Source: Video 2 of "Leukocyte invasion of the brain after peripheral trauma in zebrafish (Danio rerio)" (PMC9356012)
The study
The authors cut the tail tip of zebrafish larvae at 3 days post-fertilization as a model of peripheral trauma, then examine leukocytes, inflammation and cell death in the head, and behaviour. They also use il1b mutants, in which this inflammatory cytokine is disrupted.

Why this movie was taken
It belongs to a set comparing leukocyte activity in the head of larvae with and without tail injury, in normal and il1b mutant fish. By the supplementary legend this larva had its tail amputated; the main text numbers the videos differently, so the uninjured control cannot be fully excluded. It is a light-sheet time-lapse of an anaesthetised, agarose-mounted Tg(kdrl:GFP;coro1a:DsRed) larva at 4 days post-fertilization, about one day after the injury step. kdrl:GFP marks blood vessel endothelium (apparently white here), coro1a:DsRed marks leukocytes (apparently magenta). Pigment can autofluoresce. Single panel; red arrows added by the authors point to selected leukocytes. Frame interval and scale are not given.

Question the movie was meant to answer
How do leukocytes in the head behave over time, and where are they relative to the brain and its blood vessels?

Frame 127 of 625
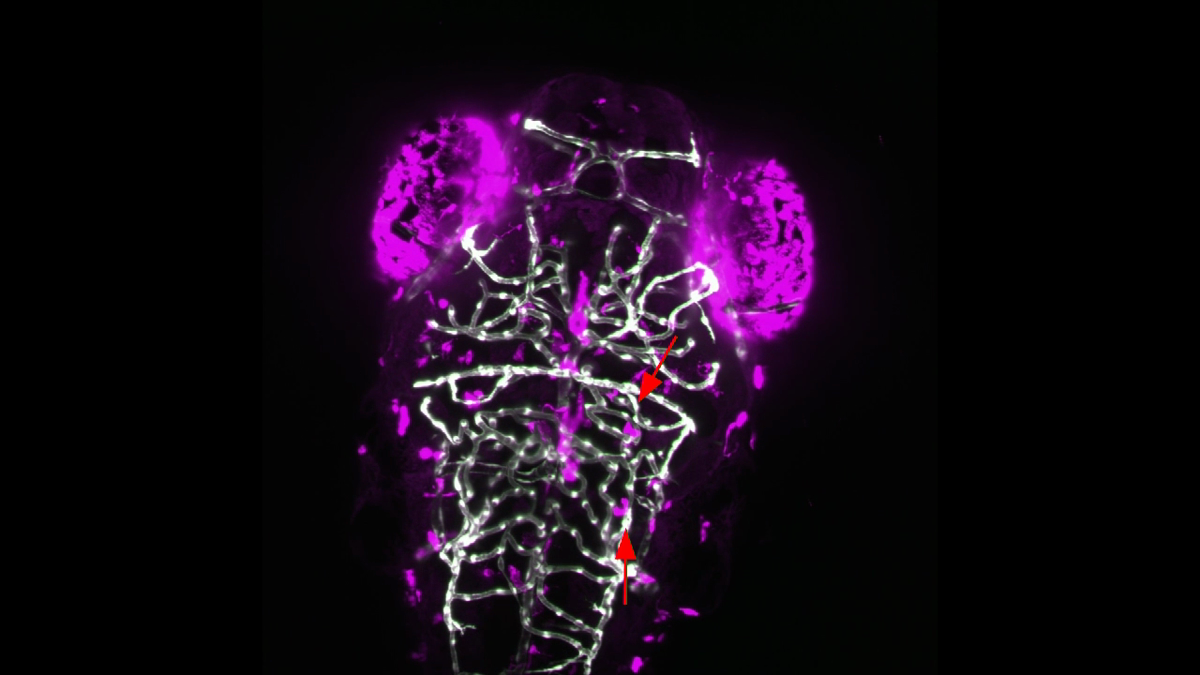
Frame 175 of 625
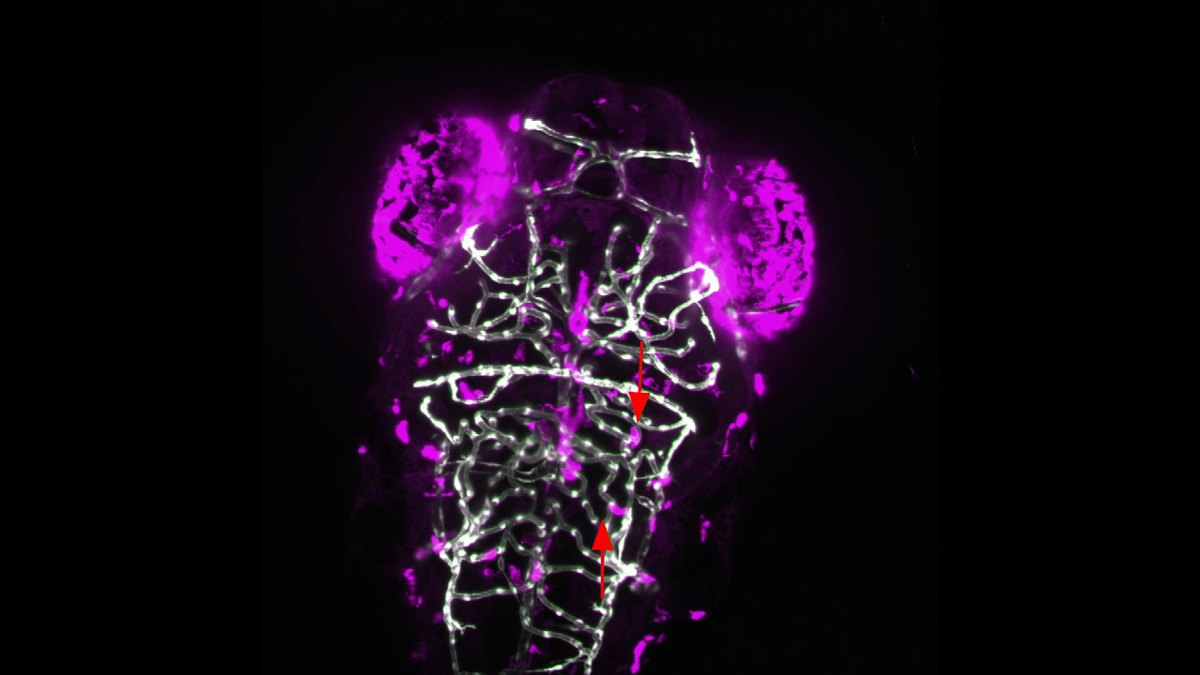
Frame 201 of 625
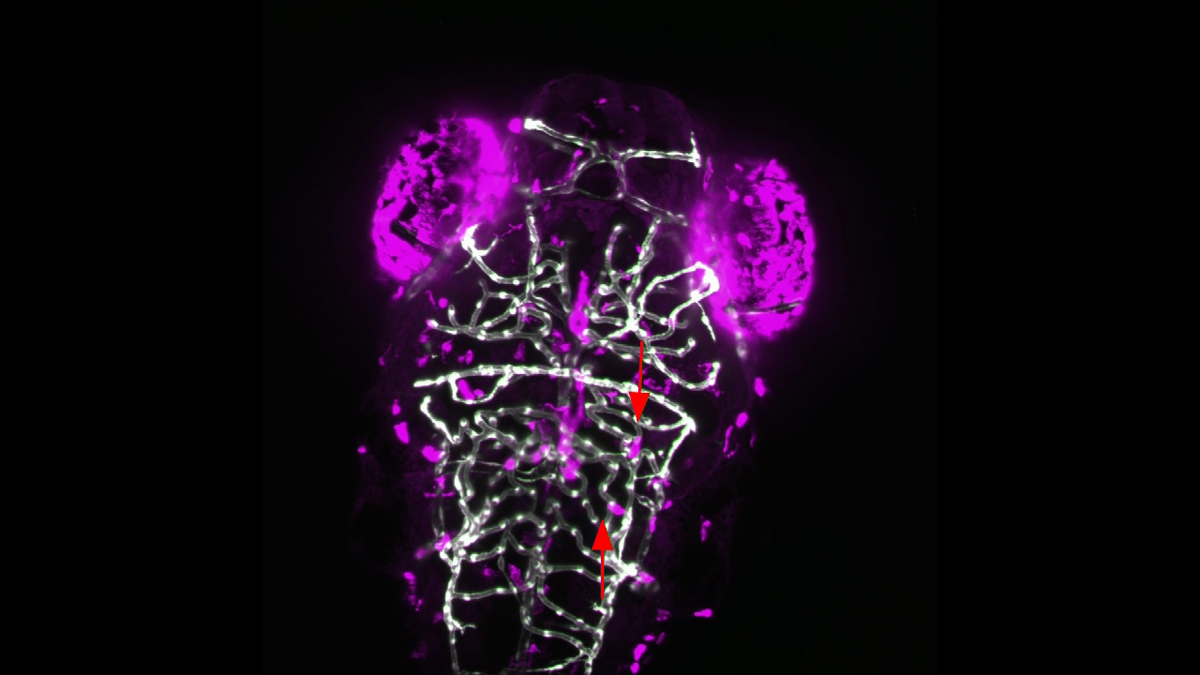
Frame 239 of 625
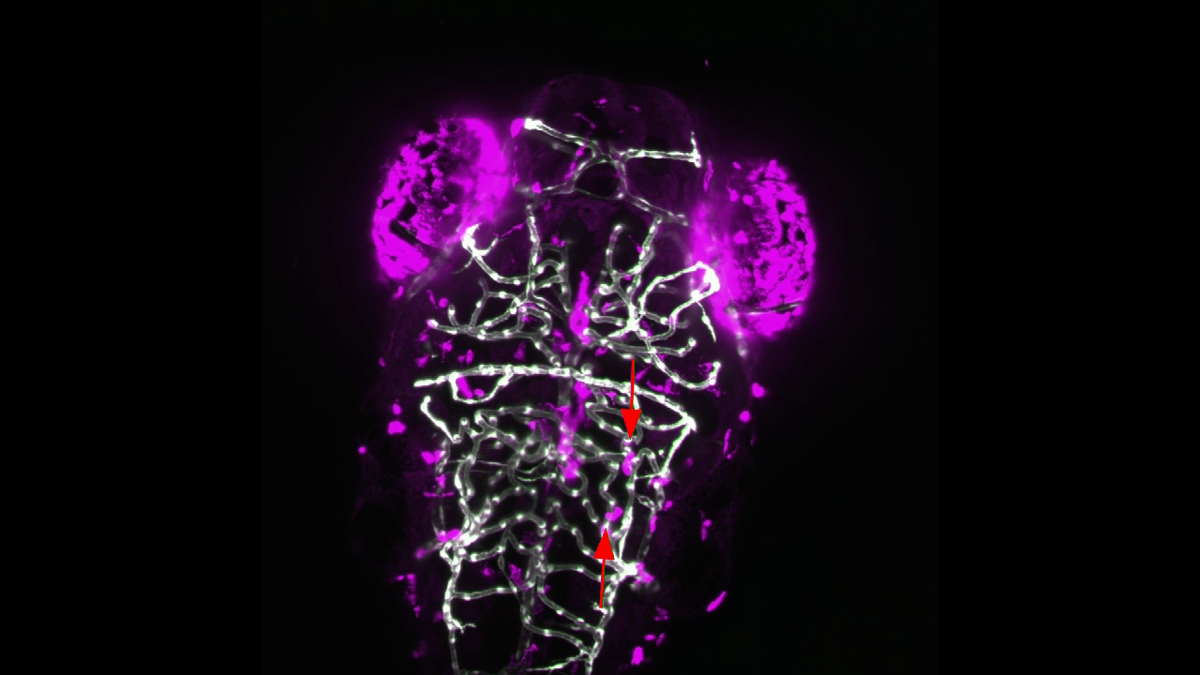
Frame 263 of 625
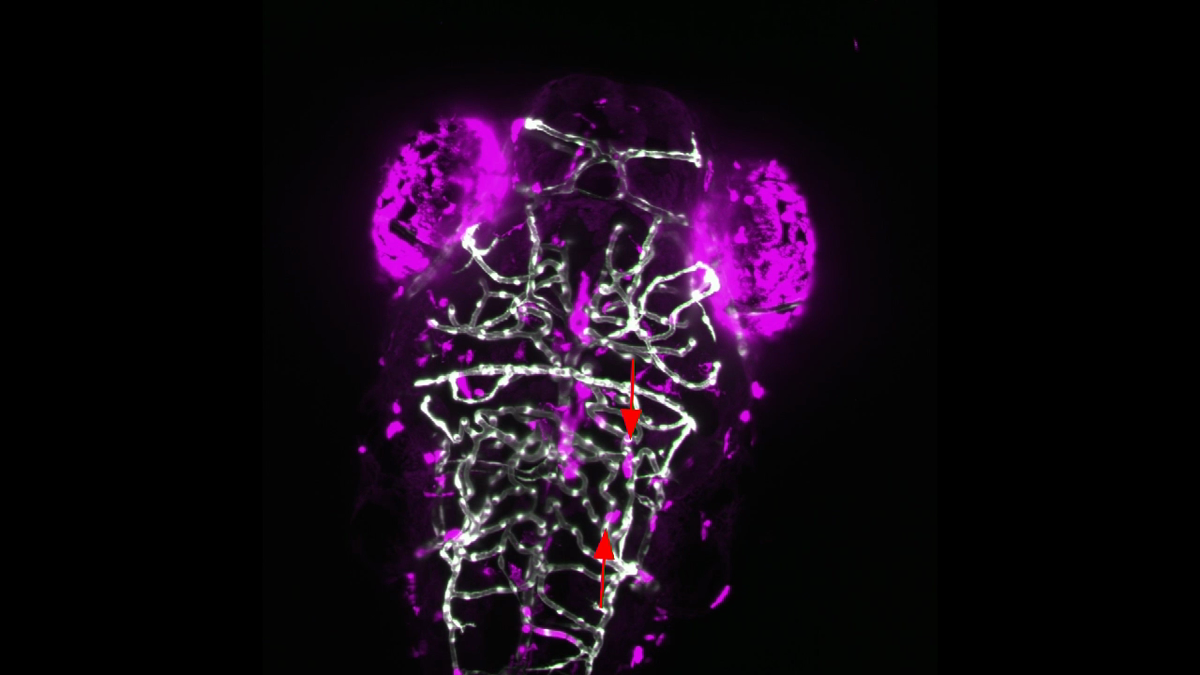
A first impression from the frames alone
Brief vessel-shaped leukocytes become common only after the first part of the movie and reuse the same sites. Seen: apart from the crescent at 51-64, short-lived patches are rare until about 115. They then recur to the end, for example forked and U-shaped cells at 177-188, a crescent at 503-514 and a group at 615-625, several over vessels used before. Inference: shape matching plus disappearance with the vessel intact fits blood-borne cells. The rise could be more circulating leukocytes, stickier endothelium, or slower flow under long anaesthesia that makes passing cells easier to catch. The earlier count in the companion larva labelled uninjured was much lower, but that is one larva per condition.

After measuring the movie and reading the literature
Immune cells flash briefly in brain vessels
In one zebrafish larva filmed about a day after its tail was cut, immune cells repeatedly appeared over hindbrain blood vessels for a single snapshot and vanished, rarely at first and then often, and repeatedly at the same spots; why they increased is unknown.

What cannot be settled comes first. There are no depth data, no labelled red cells and one larva per condition, so neither the cause of the rise nor a link to injury is tested.

What is seen is solid for this larva. The 625 frames are 50 images held about 12.5 frames each, so a patch lasting 'frames 51-64' was caught once. I found 75 magenta patches present at a single time point; 71 lie mostly on vessel, and many fill and bend with the lumen while the vessel stays unchanged. They are not 75 cells. Merging fragments leaves 65, and a strict filter that removes any with a mobile object nearby leaves 33.

They become common later: 3 of 75 fall in points 0-10 and 72 afterwards, with p = 0.003 over all possible change points. The strict set agrees (p = 0.011), but its rise is nearer point 20, so the onset frame of about 115 is not secure. Sites are reused: 57% of patches recur at a used spot against 20% by chance, and reuse stays above a null that moves patches only within 20-40 px on local vessel. One site was lit at nine time points. Implants, brightness and drift exclude simple artefacts.

The other movies lack the pattern: 8 patches in the uninjured larva, 1 in the mutant and 3 in the injured mutant; strictly 4, 1 and 2. Sensitivity differs at most twofold. Evidence against an injury effect is that half of the uninjured larva's patches form one real intravascular burst, that Videos 5-6, probably from an injured larva, show little, and that the rise happens during imaging.

Most patches are probably blood-borne leukocytes, inferred from shape and sudden loss. Brief pausing at favoured segments is about an even bet. Only 8 of 131 pixel-wise runs last two points, and none longer, which argues against firm adhesion, though a few sites stay lit longer in raw traces, including one at points 0-3. Slower flow in this animal, more leukocytes in blood and stickier vessels all remain possible; flow slowing is slightly ahead.

The paper reports no movement into or out of vessels and does not describe cells within them; its time-lapse figure follows extravascular cells, and the supplementary figures do not address it. Nothing here contradicts it. The nearest known result is increased rolling and adhesion in cerebral vessels of mice with colitis. What remains new is a single-larva description of a within-movie rise and site reuse.

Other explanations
(1) Blood flow slowing in this larva after mounting or under tricaine: about 40% as main cause of the rise. For: it begins during imaging; the uninjured larva has one burst of blurred cells, so injury is not required. Against: three other mounted larvae show no such rise. Mean vessel width fell about 4% early to late (5.17 to 4.94 px) without a step at onset; this does not measure flow.
(2) More leukocytes in blood: about 30%. For: caudal transection mobilises neutrophils in larvae (PMC5470028). Against: that work covers the first hours; total magenta area here falls slightly, though eyes and resident cells dominate it.
(3) Stickier endothelium: about 20%. For: reuse. Against: no lasting adhesion.
(4) Cells outside vessels crossing over them: main source of all patches about 7%; of a minority, likely.
(5) Artefact of display, drift, bleaching or repeated frames: under 3%.

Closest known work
Nearest: PMC8981853 (opened, passages): mice with colitis have more rolling and adherent leukocytes on cerebral vessels, with anxiety-like behaviour. Same: peripheral inflammation and leukocytes in brain vessels. Differs: mouse, pial vessels, n of 6-7 per group, adhesion of 30 s or longer. PMC5470028 (opened, passages): zebrafish caudal transection and circulating neutrophils in tail vessels; not brain, earlier times. PMC8962364 (opened, passages): leukocyte-linked capillary stalls in mouse brain after pericyte loss. PMC9356012 (opened): source. PMC4102563: abstract opening only. Left as new: within-movie rise and reuse of hindbrain vessel sites in one larva.

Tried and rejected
Frame runs as dwell times. Bleaching, drift, time-dependent sensitivity. Narrow-vessel preference: 5.36 px at events, 5.65 overall, no meaningful difference. Synchronised batches: late variance/mean 1.16. Treating 75 patches as 75 cells: rejected, 65 merged and 33 strict. On-vessel share as proof by itself: weak, since the few control detections also score 0.85. Videos 5-6 as replication: not found.

